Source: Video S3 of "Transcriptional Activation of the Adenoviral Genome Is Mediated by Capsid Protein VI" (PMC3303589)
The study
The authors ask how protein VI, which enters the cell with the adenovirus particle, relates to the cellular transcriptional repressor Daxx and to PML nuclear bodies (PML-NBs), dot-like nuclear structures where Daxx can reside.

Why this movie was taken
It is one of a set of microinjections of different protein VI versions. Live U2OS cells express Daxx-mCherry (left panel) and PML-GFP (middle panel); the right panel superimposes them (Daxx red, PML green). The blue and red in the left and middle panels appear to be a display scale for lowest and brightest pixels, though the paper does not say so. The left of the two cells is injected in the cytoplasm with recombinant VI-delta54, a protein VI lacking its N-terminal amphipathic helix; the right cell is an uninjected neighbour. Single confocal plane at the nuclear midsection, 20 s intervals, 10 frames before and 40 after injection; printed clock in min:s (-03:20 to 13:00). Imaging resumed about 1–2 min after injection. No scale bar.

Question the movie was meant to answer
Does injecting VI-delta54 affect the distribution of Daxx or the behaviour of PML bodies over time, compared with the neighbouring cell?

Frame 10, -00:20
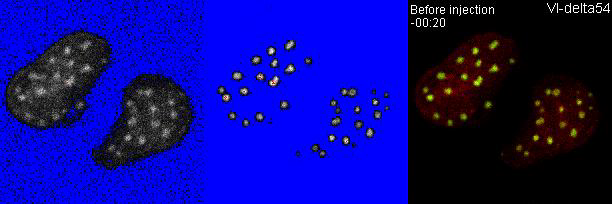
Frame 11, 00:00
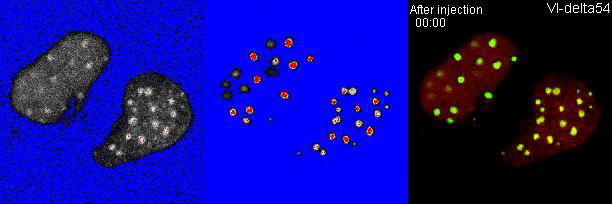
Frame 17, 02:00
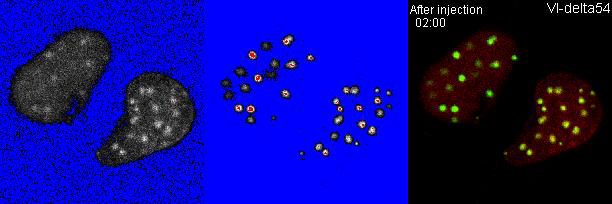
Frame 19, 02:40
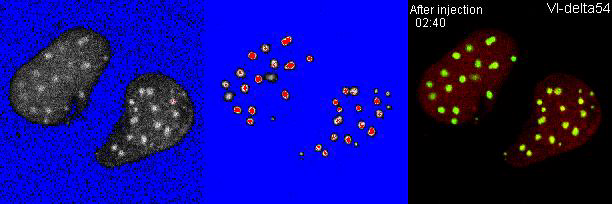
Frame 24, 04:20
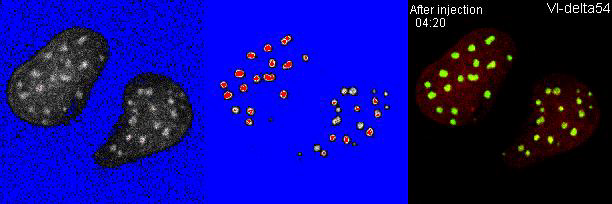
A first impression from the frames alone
Daxx transiently leaves intact, bright PML bodies for the nucleoplasm, then returns within minutes. Frames: when imaging resumes, well-focused bodies with strong PML-GFP carry much weaker Daxx peaks. The nucleoplasm is brighter and smoother, and the neighbour's bodies stay Daxx-rich. The notes put occupancy at about 1.6 times the nucleoplasm at 00:40 and near baseline by about 05:00-06:00. The companion movies described in the summary lack this early drop. Established: Daxx binds SUMO-modified PML reversibly, and stresses such as heat shock are reported to release it. Inference: without its membrane-binding helix, VI-delta54 may be less trapped on membranes and reach the nucleus as a short pulse of soluble competitor. A stress signal after membrane puncture is equally possible.

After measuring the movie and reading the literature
Daxx briefly leaves PML bodies after VI-delta54 injection
In one cell injected with an adenovirus protein lacking its helix, the repressor Daxx was partly lost from nuclear PML dots for about three minutes and then returned, which is what the source paper's own video legend reports.

What cannot be tested here comes first: no early buffer control, labelled protein or z-stack is available, and only one VI-delta54-injected cell is shown.

Daxx sits in PML bodies and exchanges rapidly with the nucleoplasm. The first reader saw it weaken in the bodies when imaging resumes after VI-delta54 injection, and return within minutes. That is in the pixels. Body-to-nucleoplasm Daxx falls from 2.79 to 1.51 by 00:40 and is back to 2.72 at 05:00, while the neighbour stays near 3. The merge panel agrees.

The loss is smaller than it looks. Many bodies in the injected nucleus go fuzzy and dim in PML as well, so they have probably moved out of plane. Of 16 tracked bodies, six stay in focus; in all six the Daxx ratio falls, five by more than a fifth, against one of 14 in the neighbour. Their raw Daxx excess is 0.91-fold while the neighbour's rises 1.42-fold, which is about a third lost, not most of it. Most nucleoplasmic brightening is shared with the neighbour.

The other proteins do not do this early: 0 of 9 in-focus bodies with VI-wt and 0 of 12 with VI-M1 fall by a fifth at resumption. Those cells later export Daxx to the cytoplasm; the VI-delta54 cell does not.

This is the published result. The Video S3 legend states displacement at about 0-3 min followed by return, and the Results propose competitive binding. The soluble-competitor idea is therefore the authors', and it remains an inference; the reader's membrane-trapping addition is untested.

What is left over is a caution. Figure 7A shows the buffer control only at about 6-8 min, when the VI-delta54 cell has also recovered, so it cannot exclude a brief injection effect. Nucleoplasmic Daxx also smooths (CV 0.279 to 0.071) and the outline shrinks 11%, both reversing alongside Daxx. Shock or a shifted optical section could cause these; the lack of an early drop in the other two injected cells argues against a general injection effect, though dose is unknown. The ratio keeps climbing to 5.19 by 13:00, but injected cells in the other movies rise too, so I do not count that as specific.

Verdict: observation confirmed in one cell, mechanism untested, finding already in the source paper. Buffer and inert-protein injections imaged as z-stacks without a gap would separate competition from shock.

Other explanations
1) Transient physical, ionic or osmotic shock from injection, about 30%. For: smoothing of nucleoplasmic Daxx, -11% outline, and 1.49 px median body displacement across the gap versus 0.51 in the neighbour, all easing as Daxx returns. Against: no early drop in S1 or S2 (0 of 9 and 0 of 12 bodies), with injected proteins dialysed into transport buffer; injected volume is unreported and may differ.
2) Focus or nuclear tilt as the main cause, about 12%. For: many bodies lose PML signal at the same time, and a new optical section could also smooth the texture. Against: 6 of 6 PML-bright bodies lose Daxx relative to nucleoplasm; neighbour stays sharp. Focus certainly exaggerates the all-body value.
3) Stress signalling releasing Daxx, about 5%: no test here; the heat-shock precedent was not found in what I read.
4) Display scaling or bleaching, about 3% for the early drop, since both cells share frame and scale. It weighs more on the late rise: neighbour 3.35 to 3.75, and the in-focus ratio also rises by 13:00 in most bodies of S1 and S2 injected cells (8 of 9 and 10 of 12), so the late rise is not specific to VI-delta54.

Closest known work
Nearest: PMC3303589 (opened; the source): same event, same cell, same 0-3 min window, same competitor explanation. Left over: the numbers, the focus caveat, the smoothing and shrinkage, and the late rise.
PMC12295420 (opened, passages): review; proteins in PML bodies can be released and re-recruited under stress. General; no injection or minute-scale data.
PMC7943007 (opened, passages): DAXX bodies colocalised with LANA, and PML bodies, mostly resist 10 min 1,6-hexanediol. Different agent and cells; bears only weakly on the shock rival.
PMC5386546 (not opened, abstract): DAXX moves from PML bodies to chromocentres on myogenic differentiation, with PML loss; much slower.
PMC5940679 (not opened, abstract): hypo-osmotic treatment loosens chromatin; background for the shock rival.

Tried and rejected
Identical consecutive frames: none. Daxx saturation as cause of lower peaks: no red Daxx pixels in the sampled post-injection frames. Averaging all 16 tracked bodies across the gap: rejected, several lost or defocused. Nucleoplasm brightening at face value: rejected, neighbour brightens too.
Results against my reading: raw Daxx excess of the 6 bodies only 0.91-fold; 9 of 14 neighbour bodies also dip slightly in ratio and 6 of 14 fall below 0.75-fold in Daxx/PML, so Daxx/PML alone is a weak measure. S1 injected Daxx/PML already drifts down (0.84 to 0.66 by 00:40) and S2's neighbour falls below 0.75-fold in 4 of 6. S2 injected ratio dips later, 1.73 to 1.45 at 04:20, with PML dimming. At 05:00 Daxx/PML is still below 0.75-fold in 4 of 6 injected bodies, but also in 9 of 14 neighbours. My first wording, 'roughly half or more' lost, is withdrawn for about 36-40% relative to the neighbour. A late 'overshoot' specific to delta54 is withdrawn. The S2 tracker gave some empty or infinite Daxx/PML values late on, not used. First script failed on an import. Searches on heat shock, osmotic stress and Daxx dynamics found nothing closer.

